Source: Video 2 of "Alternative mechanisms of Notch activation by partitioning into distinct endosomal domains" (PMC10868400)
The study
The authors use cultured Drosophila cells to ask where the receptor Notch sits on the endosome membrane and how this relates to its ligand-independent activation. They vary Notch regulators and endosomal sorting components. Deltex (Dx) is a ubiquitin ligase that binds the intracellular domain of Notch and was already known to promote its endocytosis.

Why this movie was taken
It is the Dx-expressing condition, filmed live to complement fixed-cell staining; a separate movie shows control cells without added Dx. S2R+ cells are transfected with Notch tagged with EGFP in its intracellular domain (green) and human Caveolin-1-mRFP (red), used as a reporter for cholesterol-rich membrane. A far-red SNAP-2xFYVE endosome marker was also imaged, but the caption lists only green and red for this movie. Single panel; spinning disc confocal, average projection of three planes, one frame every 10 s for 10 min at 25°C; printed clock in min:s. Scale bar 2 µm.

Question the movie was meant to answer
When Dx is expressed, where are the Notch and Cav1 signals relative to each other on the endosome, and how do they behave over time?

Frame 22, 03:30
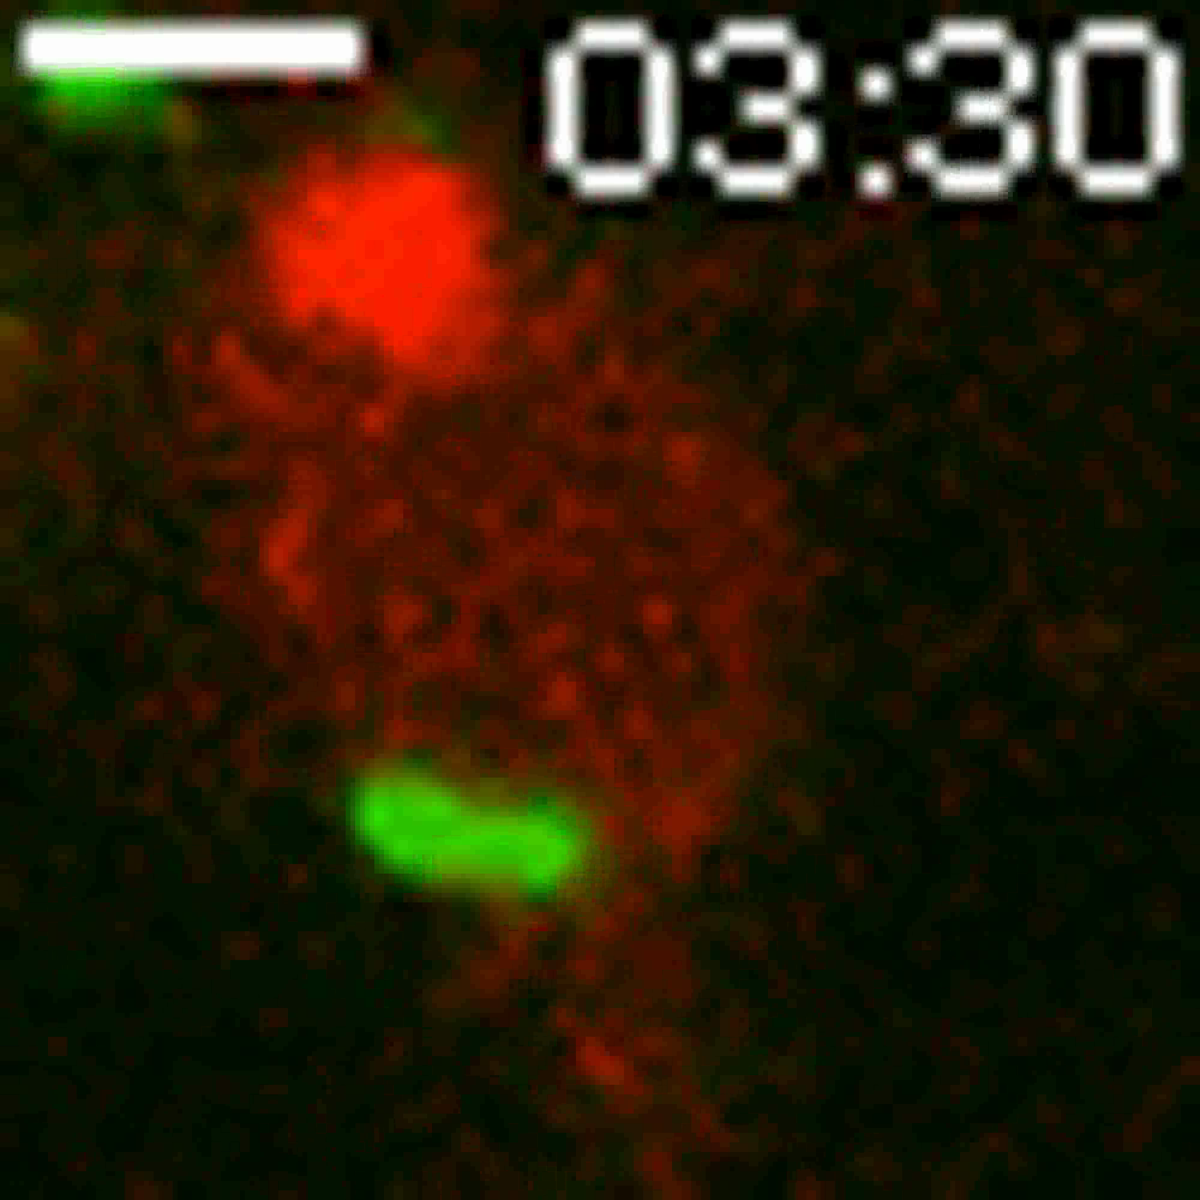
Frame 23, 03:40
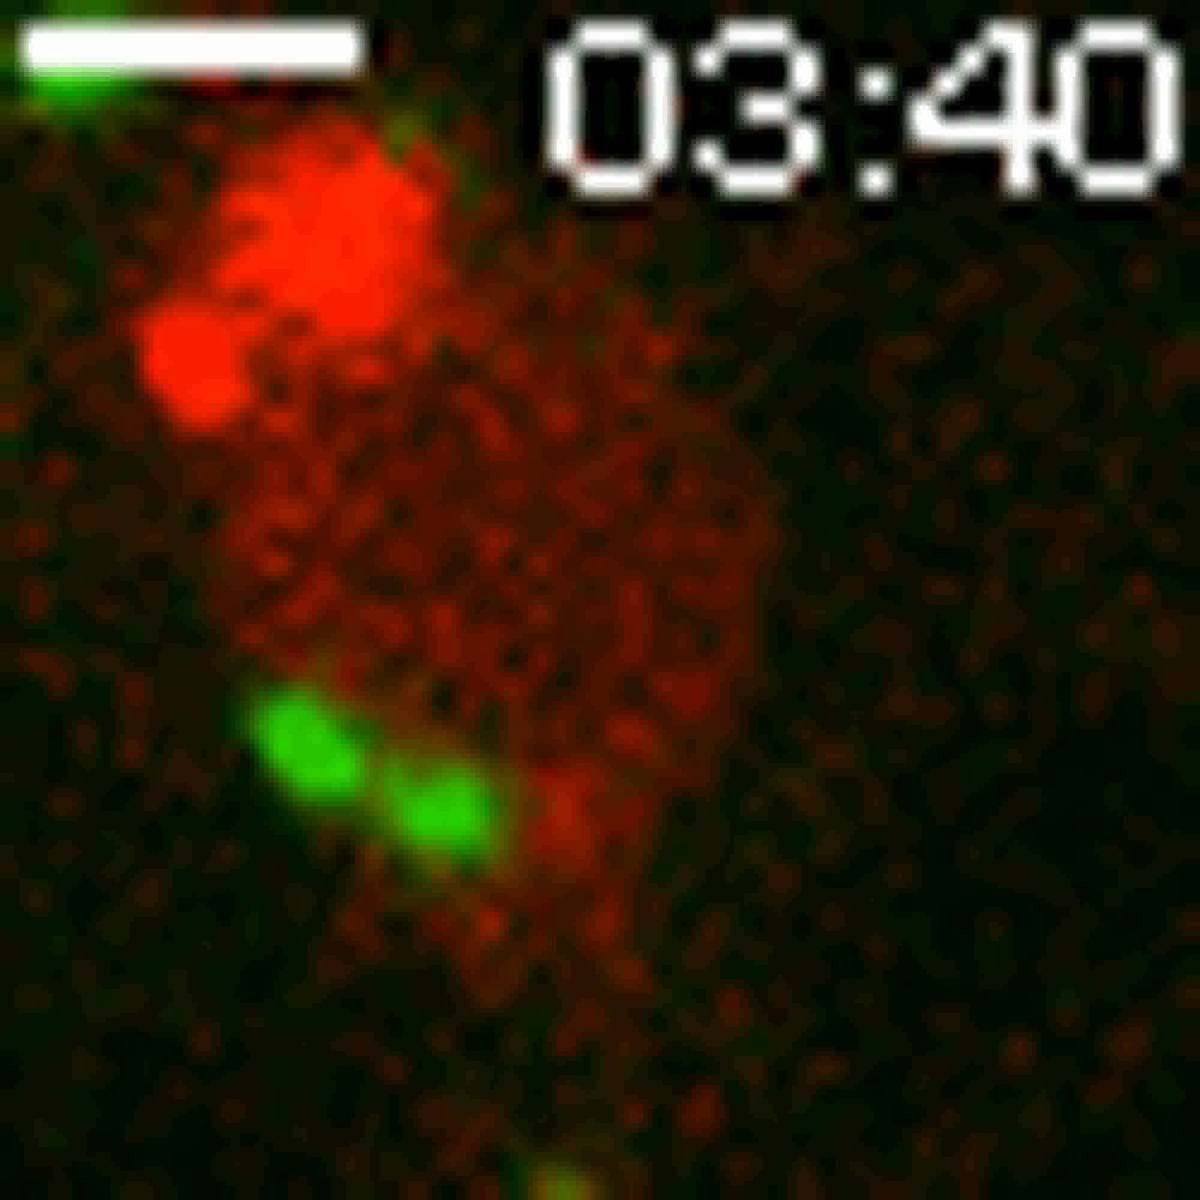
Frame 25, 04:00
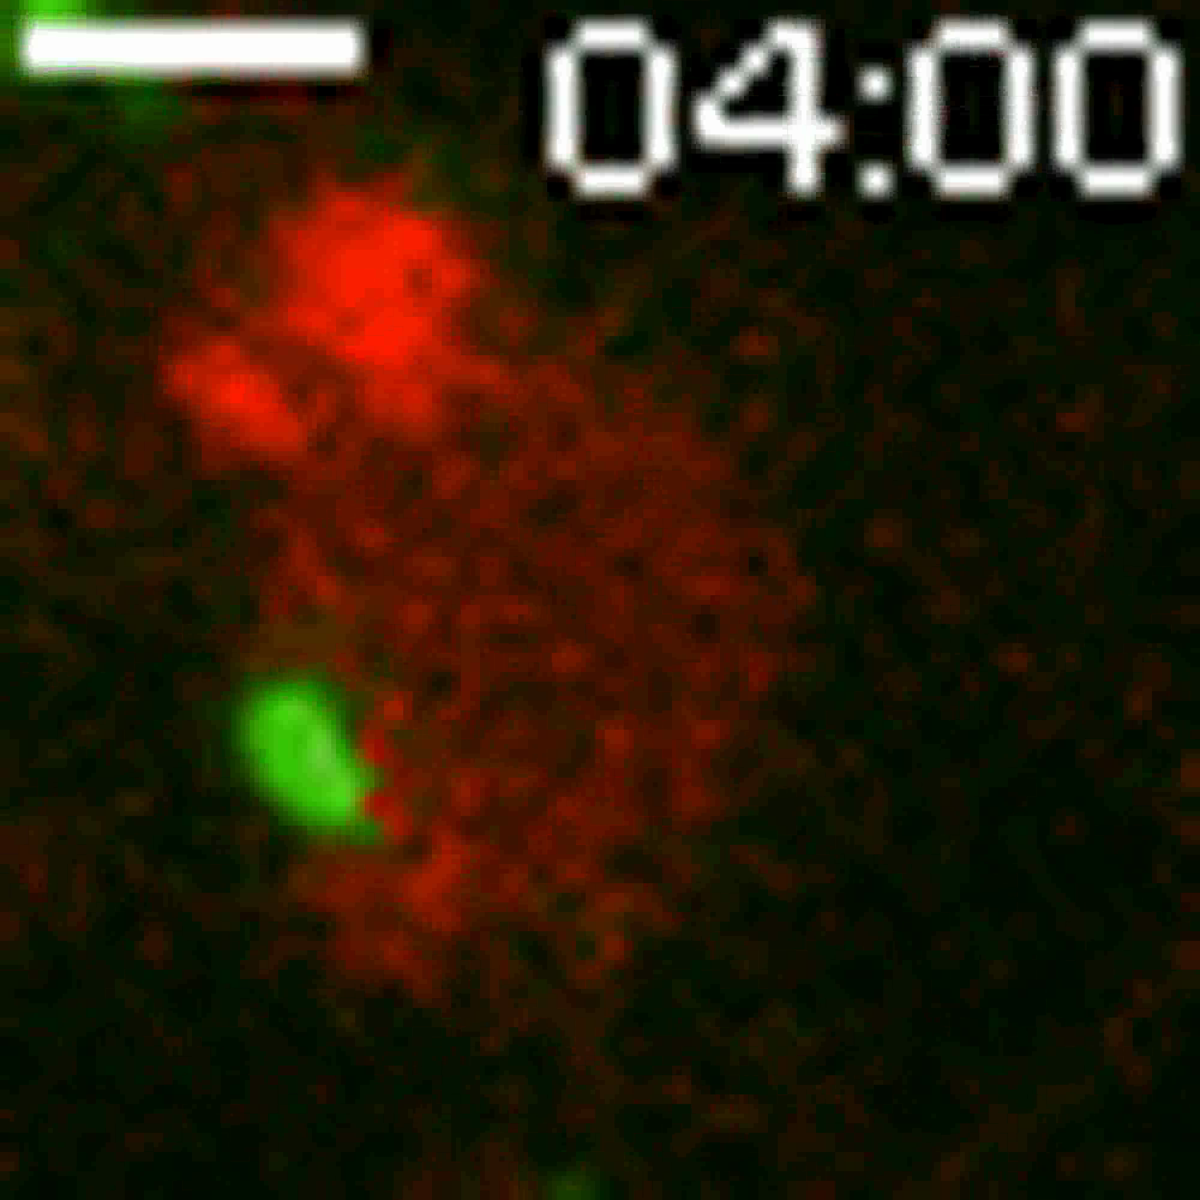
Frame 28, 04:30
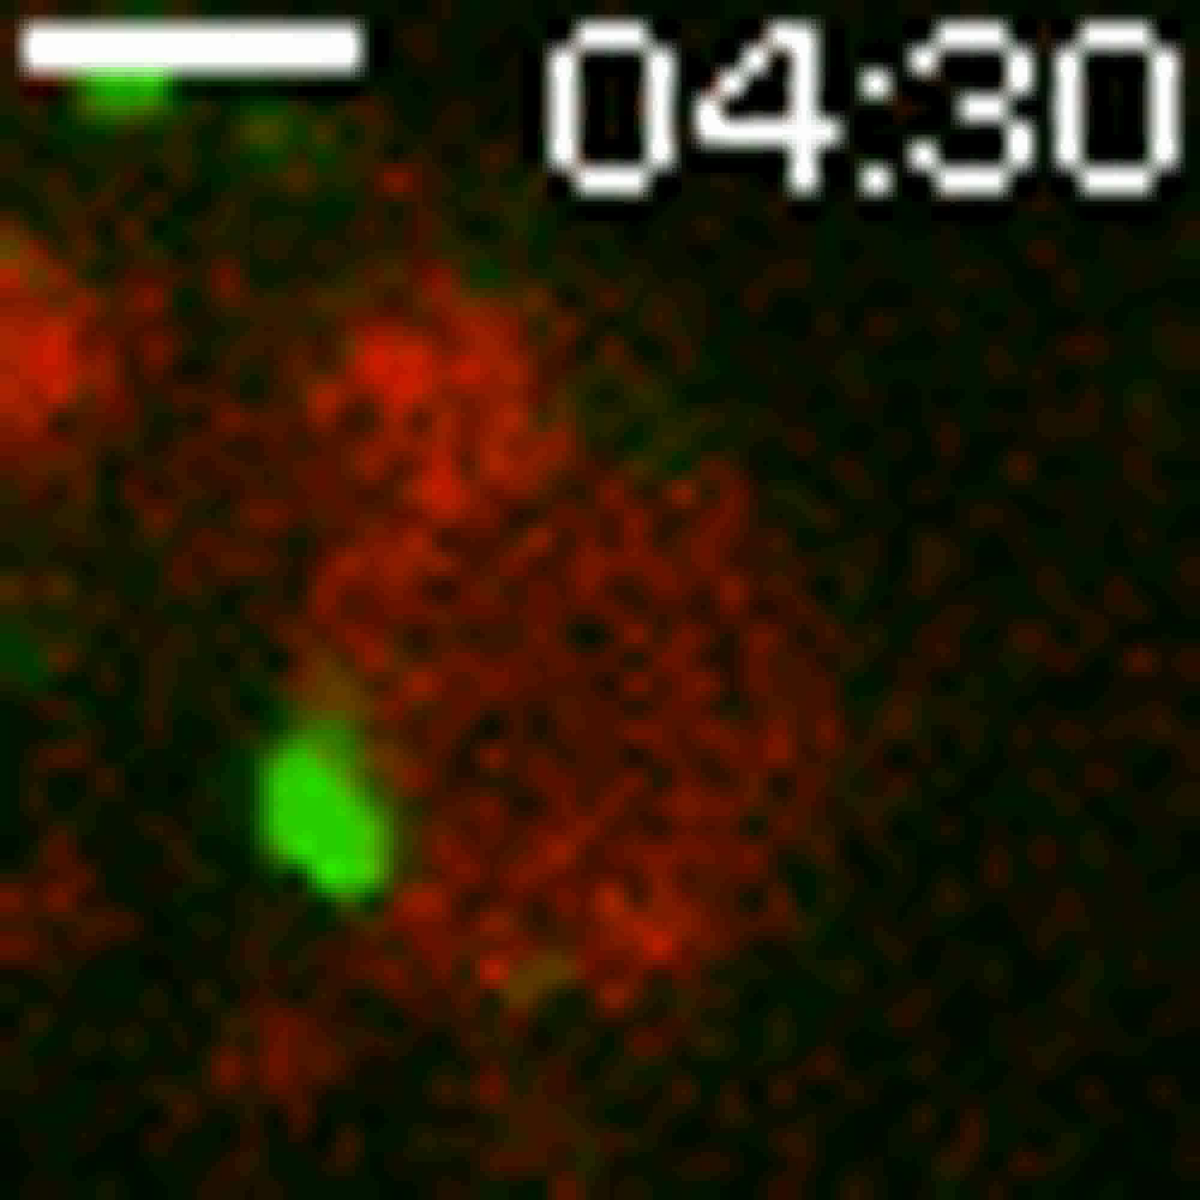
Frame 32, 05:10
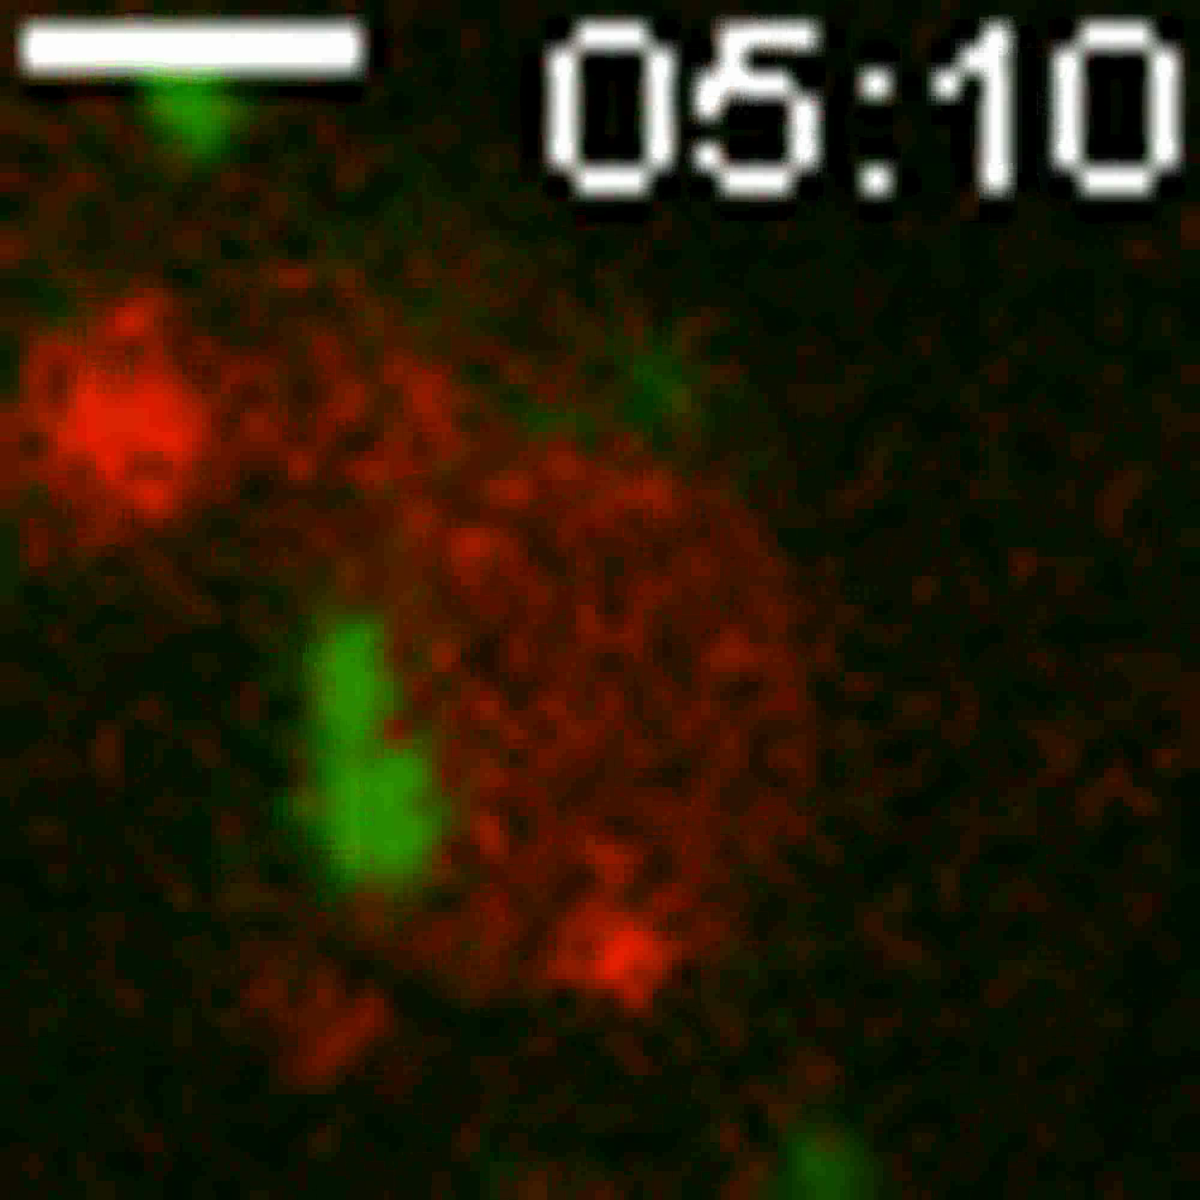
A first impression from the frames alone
An intact Notch domain migrates round the endosome toward a Cav1 mass that keeps its bearing. Seen: between 03:20 and 07:30 the Notch domain moves along the rim from the pole opposite the mass to beside it (about 3 µm by the notes) and does not disperse. The mass keeps roughly the same bearing whenever it is visible. Smaller Cav1 patches do not turn with Notch. Inference: either a micron-sized receptor domain drifts laterally as one unit, or the endosome rotates while the mass is held from outside, for example by cytoskeleton or a contact site. The background predicts where Notch sits, not that the whole domain travels. If the domain is mobile, its contacts with Cav1 membrane are made and broken by movement as well as by sorting.

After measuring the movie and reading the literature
Notch patch swings round endosome beside bright neighbour
On the one endosome filmed, a large patch of the receptor Notch swung about 90 degrees round the edge in roughly 90 seconds while a bright body stayed on the same side, but that body looks like a separate neighbour, and whether Notch slid or the endosome turned cannot be settled from this movie.

What decides between a sliding Notch domain and a turning endosome is a mark on the limiting membrane, and there is none: FYVE is printed for 00:00 only (Fig. 1F). My substitute, correlating Cav1 round the rim, did not separate the two (return leg r 0.46 without rotation, 0.50 with it), and on the short outward leg one lag went against co-rotation. The cause is therefore untested, and everything here concerns one endosome.

What is seen is clear. The main Notch domain moves from the bottom of the rim (-90°) at 03:20 to the left side (-183°) at 04:50, about 2.8 µm, while the bright Cav1 mass holds -241 ± 7° in the 18 of 26 frames where it is clear. The gap closes from 2.27 to 0.26 µm. A second tracker agrees. But the movement takes 90 s, not four minutes; it reverses a smaller swing the other way at 02:30-02:50, and Notch then hovers. It rocks and stalls rather than migrating toward the mass. The domain remains compact but changes length, looks two-lobed at times and loses flux.

The mass is a poor reference. Its centre lies outside the fitted rim in 47 of 47 clear frames, and a Notch cap sits on its far side in 14 of 14 frames from 07:50. It fades while another red body comes in from the left. The authors' Cav1 arrows point at the small patch beside Notch instead. A neighbouring endosome, about 75% likely in my judgement, need not turn with this one.

The small Cav1 spots do not settle it. In frames 16-18 the adjacent patch turns with Notch, then is lost. In the return leg one linking of faint spots follows Notch (slope 0.92, chosen knowing Notch's path); another stays still (slope 0.16, present in 6 of 8 frames). Later a south-east patch shifts while Notch hovers, as the reader said.

Such swings are not special to Dx: in the control movie 2 of 2 domains move, in opposite senses, which needs lateral drift or an out-of-plane turn. The main Vps4EQ domain moves at most 14° in 90 s.

The paper already captions this movie as independent dynamics and prints the swing. Lateral movement of endosomal domains (PMC3380866) and stepwise endosome rotation (PMC11304332) are both known. Rocking beside a neighbour 45%, lateral drift 30%, tilt 25%. Interest is low.

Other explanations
1. Lateral drift of the Notch domain in a non-rotating membrane, about 30%. For: static linking of the return-leg spot (slope 0.16, 6 of 8 frames); SE patch moves independently at 05:10-06:00; V1 domains move in opposite senses, impossible for one in-plane rotation; caption says independent dynamics. Against: the patch beside Notch moves with it in frames 16-18.
2. Out-of-plane turn or tilt, about 25%. For: three averaged planes (about 0.7-1 µm) sample an endosome about 3.4 µm wide; flux, arc length and spots change; V1 counter-motion fits it too. Against: Notch stays on the rim in every frame with a smooth bearing.
3. Directed migration to the Cav1 mass: not supported; the motion reverses an earlier swing, then hovers for minutes.
4. Tracking or drift artefact: not the whole cause; ±6 px gives ±10°, and a second tracker agrees.
Whether motors, actin or a contact site drive the motion is untested.

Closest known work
Nearest opened: PMC10868400 (source): same endosome and swing printed, called independent dynamics. Left over: the timing and angle (about 93° in 90 s, reversing), the mass lying outside the rim, and the unresolved choice between slide and rotation; these are measurements, not a new result. 
PMC3380866 (opened in passages): WASH domains on enlarged endosomes filmed coalescing laterally after actin depolymerisation. Same: large domains move on an endosome. Differs: marker, cells, drug. 
PMC11304332 (opened in passages): endosomes in live cells show discontinuous 3D angular displacement. Same: endosomes rotate in steps. Differs: gold nanorods, no membrane domains. 
Not opened (abstract only): PMC9512794 (phagosome rotation), PMC1851096 (raft-like late endosome domains).

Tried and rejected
First circle fit slipped in frames 4-16, replaced by an edge fit. Automatic SE-spot track jumped between objects, replaced by listing rim maxima against the lumen maximum; the lumen maximum reaches z 4.1, so return-leg spots at z 3.2-4.2 are not above noise. Rim correlation under rotation models: not discriminating. My earlier statement that the small spots contradict the reader in both legs is withdrawn: the static linking is not excluded. Frozen frames: none, every frame-to-frame difference is at least 5.7.

